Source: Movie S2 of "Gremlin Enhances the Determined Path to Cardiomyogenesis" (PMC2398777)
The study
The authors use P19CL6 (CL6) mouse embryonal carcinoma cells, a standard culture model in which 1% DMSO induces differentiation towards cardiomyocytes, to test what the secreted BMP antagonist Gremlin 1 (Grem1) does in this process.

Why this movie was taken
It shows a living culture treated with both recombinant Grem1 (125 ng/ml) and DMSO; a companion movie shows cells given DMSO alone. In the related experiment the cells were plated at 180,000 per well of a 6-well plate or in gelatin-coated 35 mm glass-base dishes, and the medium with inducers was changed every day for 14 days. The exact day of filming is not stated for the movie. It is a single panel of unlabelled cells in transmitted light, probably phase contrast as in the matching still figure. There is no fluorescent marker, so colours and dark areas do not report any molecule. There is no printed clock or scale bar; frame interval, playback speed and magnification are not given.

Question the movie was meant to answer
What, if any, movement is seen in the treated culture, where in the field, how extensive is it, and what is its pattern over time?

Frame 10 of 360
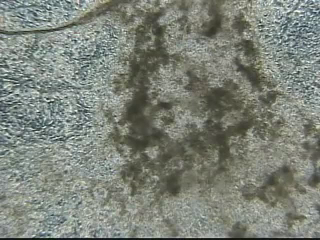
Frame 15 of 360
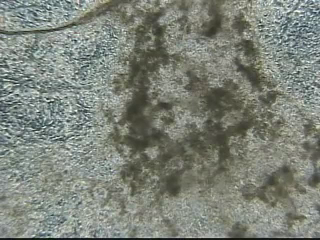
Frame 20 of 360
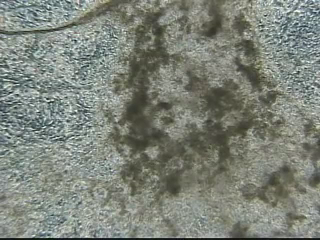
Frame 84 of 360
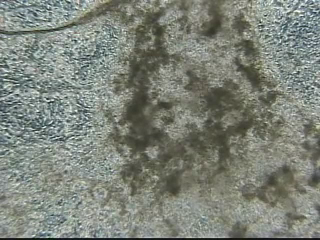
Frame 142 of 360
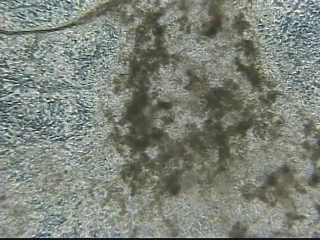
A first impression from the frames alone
Activity fills most of the cycle, as in a circulating wave. Measured peaks run far sheet (about 32), network gaps (38), small clumps (42), field edge (43), then the far sheet again (51). The small patch by the strand moved at about frames 7-10, between the edge movement near frame 3 and the far-sheet twitch at 11-13. Some part of the tissue is therefore moving during most of each 19-20 frame cycle, with little common rest. A focal pacemaker with fast conduction normally leaves a shared quiet interval. A wave circulating around an obstacle would instead show near-complete phase coverage and a very steady cycle, as seen here. Re-entry is an inference: much of the path would lie outside the field, and a slow focal wave could look the same.

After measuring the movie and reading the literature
Slow beat wave crosses culture; re-entry unproven
In one filmed culture of heart-like cells, every measured twitch starts at the upper left and takes about half a beat to cross the picture, followed by a brief rest of the visible field; nothing seen shows that the wave goes round in a circle, but the film cannot rule it out.

The decisive tests, a wide-field voltage or calcium map and a stimulus to reset or stop the rhythm, cannot be made from this film. What follows concerns one culture and one field.

The culture beats as one coupled tissue, but not all at once. I measured sub-pixel movement in small blocks and compared beats. The beat repeats every 19.2-19.3 frames, scatter about a quarter of a frame. The first reader was right about the order. The small patch by the dark strand moves before the left sheet in 16 of 16 beats, and the sheet moves downward in 16 of 16. The network follows, then the right-hand clumps and edge.

The claim of little common rest was overstated. Before the strand patch moves, the visible field falls quiet: below a fifth of peak speed for at least two frame steps in 16 of 16 beats, though below a tenth in only 12 of 16. Averaged, the rest lasts about an eighth of the cycle. Something does move during most of the cycle, but that includes relaxation and passive pulling: the network is tugged by the sheet before its own contraction. Main local deformation times span about 0.6 of a cycle.

Does the wave circulate? No closed loop or singularity is visible, although that test is weak here. The crossing time stayed near 9.3 frames while cycle length wandered from 18.7 to 19.5; it did not grow in proportion. I first read a slight slowing at short cycles as support for a pacemaker. It fails once slow drift is respected (circular-shift p 0.07 or more), resting mainly on three successive short beats, so I withdraw it. Timing therefore favours a pacemaker only modestly: an unseen return path could hold all the variation, and a circuit partly out of frame would also leave the frame quiet at times. I put a slow wave from an off-field or edge source at about 65% and re-entry at about 15-20%.

The real feature is a delay of 0.3-0.4 cycle across the upper border between sheet and network, shorter near y 150, where the network seems to be entered (averaged map). Direction inside the network is poorly fitted. The DMSO-only film shows no comparable beat and cannot test this.

The paper scores beating area; in the text and figures read I found no propagation analysis. The nearest opened paper maps focal and re-entrant activity in rat monolayers. Contraction need not follow excitation. What remains is one further example of a familiar behaviour.

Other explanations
1. Re-entry with the return limb outside the field, about 20%. For: half-cycle in-field delay, steady period, possible turn of direction (down the left sheet, up the network). Against: no closed loop or singularity in view, and cycle variation is not shared by the visible half. The winding test is weak, because adjacent areas differ by nearly half a cycle. Not excluded.
2. Two or more pacemaking regions locked 1:1 with a delay, about 10%. For: abrupt step between sheet and network. Against: left-to-network lag SD is 0.06 frame over 15 beats, which locking could also give.
3. Passive pulling creates the whole order, about 4%. For: left and central network first move with the sheet (0.53-0.55), then again at 0.87, so coverage is inflated. Against: local deformation keeps the order.
4. Stage, compression or splice artefact, under 1%: region-specific directions and phases recur over 16 beats.

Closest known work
Nearest: PMC4452796 (passages opened). Spontaneous activity of neonatal rat monolayers, mostly focal, with an example of spontaneous re-entry on glass, stable at 255 ms, with uneven local delay. Same: steady spontaneous period and uneven delay. Differs: calcium mapping shows the closed loop; here only contraction, no loop. What is left as new is only the example: a half-cycle stepwise contraction sequence in one P19CL6 culture.
PMC7070090 (passages opened): re-entrant waves in hiPSC-cardiomyocyte rings, no long rests, about 2 cm/s. Differs: built ring, loop mapped.
PMC4585316 (passages opened): murine stem-cell-derived cardiomyocyte strands conduct at 5.5 cm/s, uneven. Differs: paced strands, electrodes.
PMC7511828 (passages opened): phase-contrast motion vectors with field potentials; contraction need not follow electrical order. Same kind of measurement, and a limit on this one.
PMC7031392 and PMC8178324: seen in search listings only. The searches turned up no P19CL6 propagation map.

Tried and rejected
Whole-field frame differencing: mostly compression noise. Maximum speed alone: mixes contraction, pulling and relaxation, so local deformation was added. Phase singularity and border winding: none, but weak. Slower conduction at short cycles: first looked significant, then withdrawn because it does not survive a drift-preserving test (circular-shift p 0.07-0.29 undetrended, 0.07-0.36 detrended) although the sign is negative in all regions. Detrended slopes reach +0.03 and +0.15 at the upper limit in two regions. Return time against cycle length: not used, since return time contains cycle length. Absolute speed: no frame interval or scale. Matching to Fig 2A b: by eye only.

